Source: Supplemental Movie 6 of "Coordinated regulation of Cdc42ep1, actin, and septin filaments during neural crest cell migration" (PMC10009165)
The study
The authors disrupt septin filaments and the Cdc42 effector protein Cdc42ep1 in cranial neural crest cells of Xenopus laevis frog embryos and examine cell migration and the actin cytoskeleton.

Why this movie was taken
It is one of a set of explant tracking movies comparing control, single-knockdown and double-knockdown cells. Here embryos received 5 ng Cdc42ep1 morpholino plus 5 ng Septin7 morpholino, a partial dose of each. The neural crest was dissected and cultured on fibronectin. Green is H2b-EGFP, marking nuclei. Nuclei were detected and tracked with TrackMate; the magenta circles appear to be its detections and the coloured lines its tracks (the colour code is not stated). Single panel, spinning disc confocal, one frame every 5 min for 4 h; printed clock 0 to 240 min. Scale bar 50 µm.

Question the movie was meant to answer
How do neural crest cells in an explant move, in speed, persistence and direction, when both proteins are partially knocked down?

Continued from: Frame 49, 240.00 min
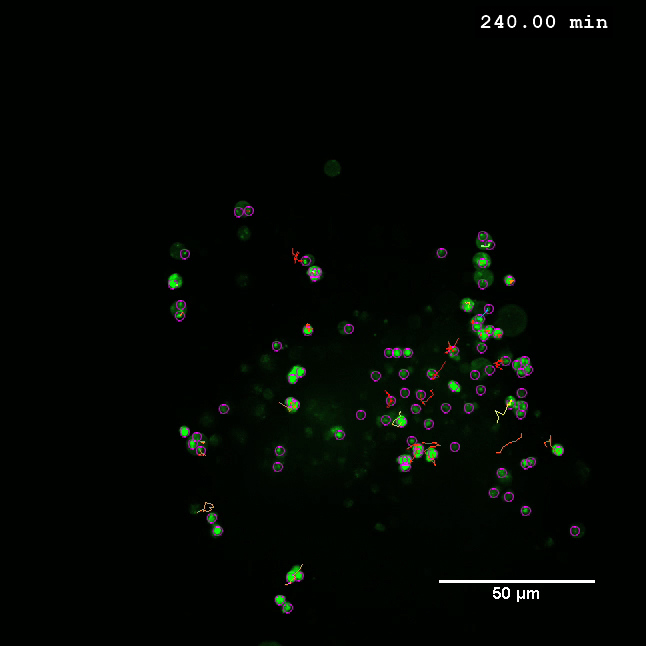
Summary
Cranial neural crest cells normally grip fibronectin, protrude through Rac and Cdc42, and disperse as contacts turn protrusions into free space. Septins and Cdc42ep1 should help organise the actomyosin behind this, though H2b-EGFP shows only nuclei. The explant began as a compact group with most nuclei in touching clumps (0 min) and loosened first at its lower rim (5-45 min), with cells moving in bursts. Lower and interior cells shifted together at 40-50 min and slipped back by 60, while edge bodies stayed put, suggesting elastic or passive movement. By 85 min one cell showed a long process behind its nucleus; it had faded by 120. After 105 min outer cells dispersed along diverging paths. A lower pair ran fast until 125 min, stalled, crept after 150 and had resumed by 200; a lower leader advanced steadily until about 155 min, then slowed and turned. By 240 min cells were scattered below and to both sides, while central nuclei drew together and then recoiled inward.

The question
Direction is outward at the lower and side margins but mixed inside. Persistence is high in a few outer cells: the lower pair's path at 105-125 min is almost straight, and the leader's nearly so at 125-170. It is low in most others, whose tracks at 85 and 240 min are knotted. Speed comes in bursts, up to about 0.95 µm/min over 20 min by the printed bar. That bar makes nuclei only 3 µm wide, so true speeds are probably several-fold higher. Measured identically in the sister movies, typical path speed is similar here and in the control, but net displacement over 30 min is about 43% of path here, about 70% or more in the control, and roughly 50% with either full-dose single knockdown. Partial double knockdown therefore spares motility but probably costs persistence, about as much as either full single dose. That fits the two proteins cooperating but does not prove it. One explant per condition, focal jumps and broken tracks are the limits.

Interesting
First, fewer than half of the nuclei stand alone in the first hour, against over 80% in the control. SEPT7-null fibroblasts become binucleate (PMC4133155), but the full-dose Septin7 explant shows mostly single nuclei, though few were in focus, and one pair here apparently separated by 105 min. Confidence in the clumping is good for this explant, and in binucleation low; adhesion, overlap or poor health could explain it. Membrane labelling and nuclei per cell across replicates would decide.

Second, interior nuclei shift together and recoil (40-60 and 235-240 min), possibly through tension carried across cell contacts. Cdc42EP1 limits contractility and motility in MDCK cells (PMC11698036), so altered tension is plausible. I am fairly confident of the shared motion, except at 55-60 min when focus jumps, and less of its cause. Confocal stacks, traction force microscopy, laser cutting and mild myosin inhibition would test it.

Third, dispersal is one-sided: nuclei spread below and sideways, but the upper edge hardly advances and loses visible nuclei after 85 min. The control also ends one-sided, losing nuclei from one flank by about 120 min, so this is not a knockdown sign by itself; tilt, focus, uneven fibronectin or regional crest differences could cause it. Replicates marked for embryonic orientation, with fluorescent fibronectin and full-depth stacks, would separate these.

